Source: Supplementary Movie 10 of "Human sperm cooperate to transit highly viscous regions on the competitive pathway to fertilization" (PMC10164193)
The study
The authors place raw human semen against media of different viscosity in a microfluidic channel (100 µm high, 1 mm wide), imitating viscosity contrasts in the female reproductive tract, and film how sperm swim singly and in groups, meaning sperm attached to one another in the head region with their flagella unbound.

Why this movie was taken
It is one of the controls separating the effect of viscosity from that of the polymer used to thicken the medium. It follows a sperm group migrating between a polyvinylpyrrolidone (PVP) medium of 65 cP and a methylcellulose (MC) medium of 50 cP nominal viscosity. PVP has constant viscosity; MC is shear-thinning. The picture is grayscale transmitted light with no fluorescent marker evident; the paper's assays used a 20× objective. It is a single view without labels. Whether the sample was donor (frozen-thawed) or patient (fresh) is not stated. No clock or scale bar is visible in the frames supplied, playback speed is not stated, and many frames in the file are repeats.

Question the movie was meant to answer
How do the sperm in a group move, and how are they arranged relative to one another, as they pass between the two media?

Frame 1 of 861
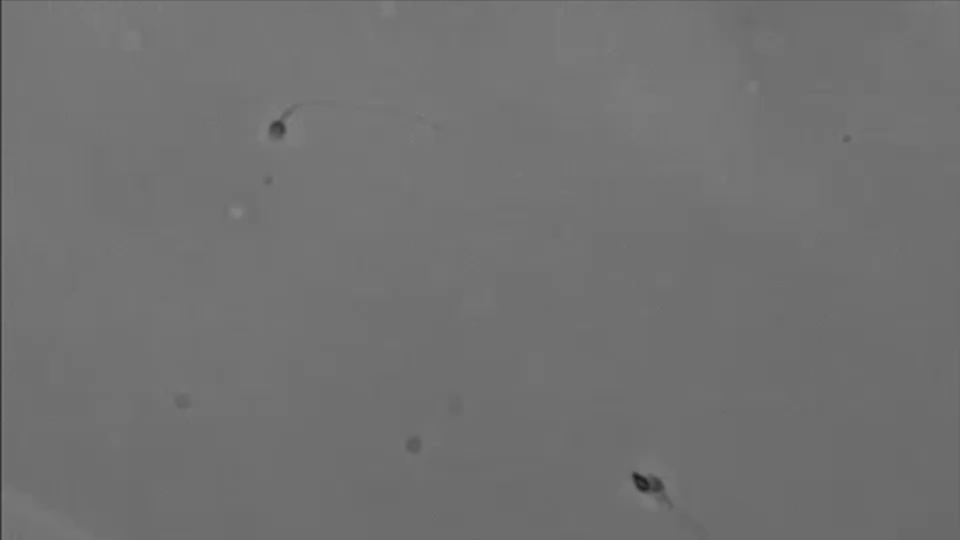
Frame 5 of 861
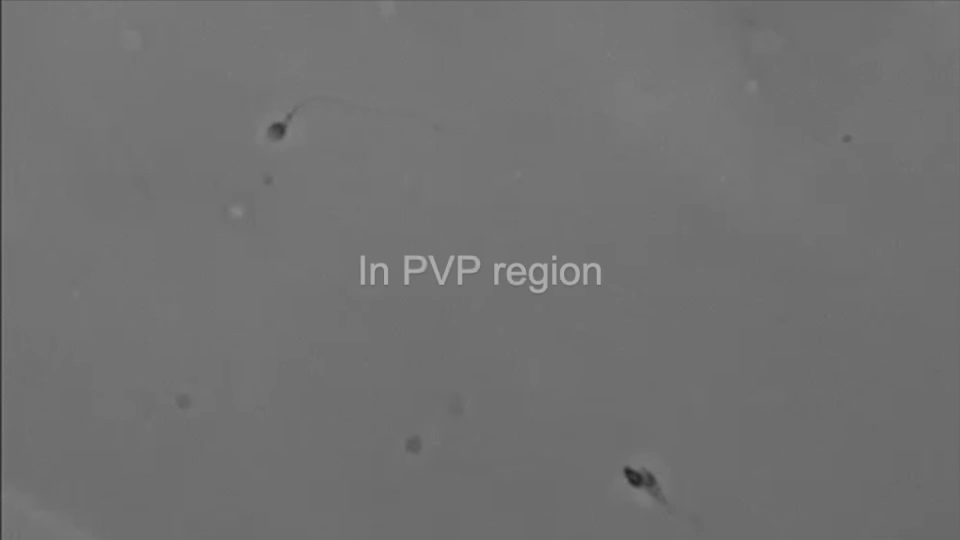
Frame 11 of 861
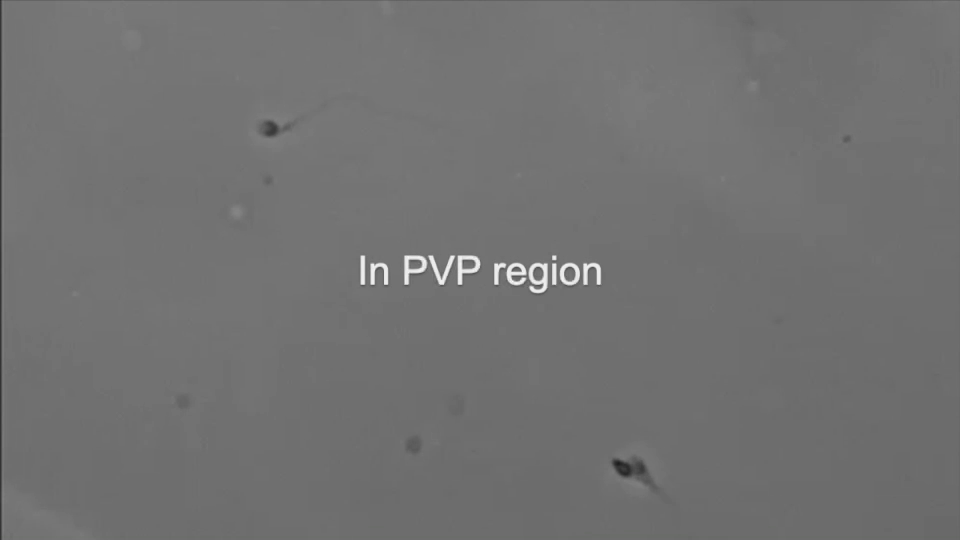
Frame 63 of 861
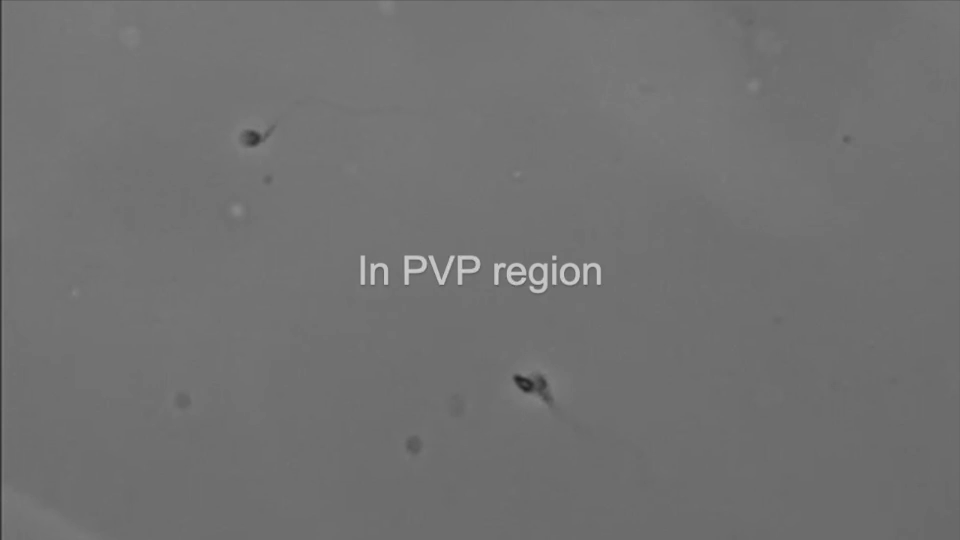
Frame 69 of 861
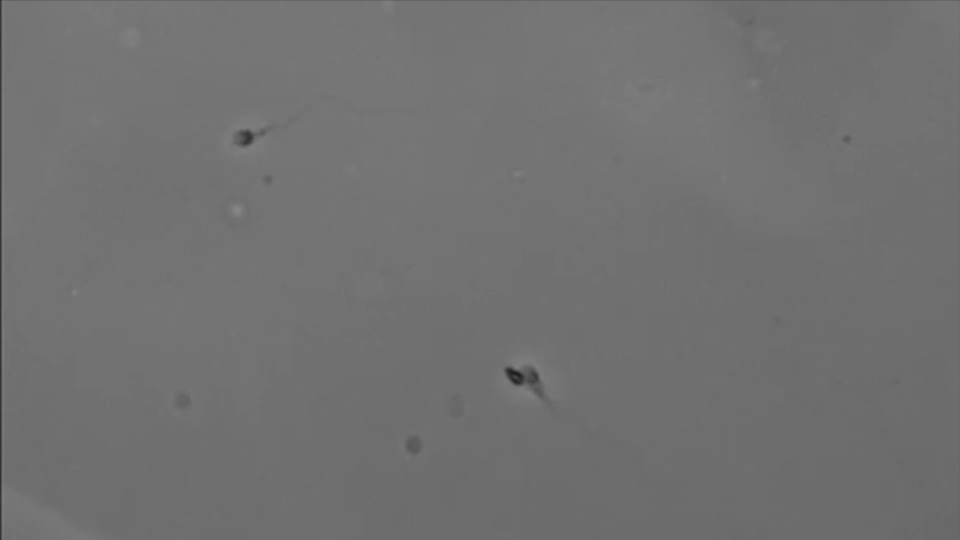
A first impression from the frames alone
The pair slows progressively, starting in PVP as it goes from staggered to abreast, while the lone sperm does not slow. Seen, by eye from sheet positions against particles: the pair covers roughly 11-12 head lengths per 100 frames at first (1-74), about 10 (97-148), about 8 (173-246), about 7 just after the pause (337-394), about 4-5 (394-443) and about 3 (467-541). The lone sperm stays near 2-2.5 head lengths per 100 frames and lies at a similar distance along the pair's direction of travel when the MC label appears. The notes call the PVP swimming steady and place most of the loss after 391, but about a third of the initial speed seems lost before the label, while the rear head draws up beside the leader. Inference: the one-behind-the-other arrangement may be the fast one (less frontal drag, better aligned thrust), and abreast heads the slow one. Travel in depth probably does not explain all of it: hiding most of the early speed for hundreds of frames would need a depth excursion comparable to the 100 µm channel, and the pair never blurs into a broad ring as the deeply defocused object in the same field does. A gradual PVP-MC mixing zone, or fatigue of one member, remains possible.

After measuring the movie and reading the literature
Joined sperm pair slows; head arrangement unproven cause
One joined pair of human sperm loses about a quarter of its speed before the methylcellulose label and about half of the rest soon after it, while a nearby single sperm does not, but the early loss begins before the heads move side by side, so that change cannot have started it.

The film follows one pair of human sperm joined at the head, swimming from PVP toward methylcellulose, with one slow single sperm nearby. The first reader saw the pair slow before the boundary label and suggested that one-behind-the-other is fast and side-by-side slow.

What is missing comes first. There is no depth tracking, no map of the interface and no second pair in this condition, so no cause is tested here. Slowing did not repeat in 0 of 2 other movies measured, though neither has this pair of media.

The slowing itself is real. Speed falls from 255 px per 100 frames (1-40) to 185 (206-250), about 27%, before the label; the single sperm averages 45-58 throughout. Removing repeated frames changes little, and a static speck rules out bulk drift.

The decline is not smooth. The early loss is nearly all transverse: the x component stays at 172-195 until frame 376 while the y component falls from 170 to about zero, so the pair is turning. After a near-plateau, speed halves around frame 377, from 195 to about 100 or less.

The arrangement idea fails on timing for the early loss. Speed falls from 255 to 198 while the heads are equally staggered (aspect 1.55-1.62). Coming abreast (0.74) takes it only to 185, and a re-elongated outline (1.75) does not restore it (173). In Movie 9 apparent aspect alternates without any advantage to stagger, but the intervals still allow a gain of about 17%. In Movie 2 an apparently abreast pair stays fast. Measurements on the other side: speed and aspect do correlate before the label (0.65, and 0.47 within 97-259), confounded with time, and the late fall coincides with the heads opening side by side. Rolling also alters projected aspect, so true stagger was never measured.

Turning, tilt and a mixing zone remain inseparable for the early loss. The pair does change depth: contrast reverses and refocusing blurs the single sperm. The single sperm barely moves and cannot reveal a spatial gradient. For the late loss I favour opening of the head contact with yaw, at only about 45%: the fall begins before the clear V at 395-399 and persists after it closes.

The paper attributes disbanding in this movie to head yaw. It plots no speed trace and no speed by arrangement. Deer-mouse work already links divergent members to slow aggregates. What is new is a single pair's speed history; I rate it low.

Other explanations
1. Staggered fast, abreast slow (the reader's inference), about 15%. For: correlation above; the late fall coincides with heads opening side by side at 379-391. Against: early loss precedes the change; abreast at 150-250 costs little; no recovery on elongation; Movie 9 change for aspect 0.6 to 1.6 is -7% (95% CI -41 to +17) and -11% (-37 to +16), which excludes only large gains; Movie 2 abreast pair is fast. Rolling changes projected aspect without changing true axial offset, so true stagger was not measured anywhere.
2. Gradual PVP-MC mixing zone, about 35% as contributor. The lone sperm is a weak control: it moves about 50 px per 100 frames and hardly samples a gradient, and lies at another depth after 445. Against simple viscosity: 50 cP MC is nominally thinner, and PVP groups are faster when thinner (Fig. 1d).
3. Travel in depth, about 25% as contributor. For: contrast passes dark, faint, dark, bright; refocus at 445 blurs the lone head (edge gradient 13.8 to 6.6). Against: showing 255 as 185 needs about 43 degrees of tilt for hundreds of frames (arithmetic), with only modest blur; depth uncalibrated.
4. Fatigue or beat change of one member: not testable at this frame rate.
5. Playback or stage artefact: unlikely as the whole cause (lone sperm steady, static debris, duplicates removed).

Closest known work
Nearest opened: PMC10164193 (source, opened; same movie): reports yaw and disbanding, the drag/alignment argument, and speed by viscosity and group size. Left as new: this pair's speed history and that its early loss precedes the change in arrangement.
PMC4123693 (opened, passages; Peromyscus aggregates): asymmetric, aligned aggregates move fast and star-shaped ones slowly because velocities cancel; same principle as slowing when axes diverge; differs in species, group size and no viscosity boundary.
Abstracts only: PMC7801662 and PMC9834246 (microswimmers reorient at viscosity gradients; Chlamydomonas scatter only from low to high viscosity); PMC13031697 (sperm bundle speed and flagellar synchrony); PMC6197292 (simulated yaw inhibits human sperm clustering in low-viscosity media).

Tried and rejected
First two trackers drifted onto debris and text, corrected in a check. My first reading, that the V-shaped splay caused the late collapse, was retested: the fall precedes the V and persists after it, so it was weakened. The shape-based aspect after about frame 390 is unreliable. Movie 9 Spearman values (-0.33, -0.24) come from overlapping windows; block bootstrap used instead, with wide intervals. Automatic debris localisation in a check was noisy (up to 10 px span) and not relied on. No µm/s given: no scale or clock. Movies 1 and 8 viewed only (many cells, moving stage).

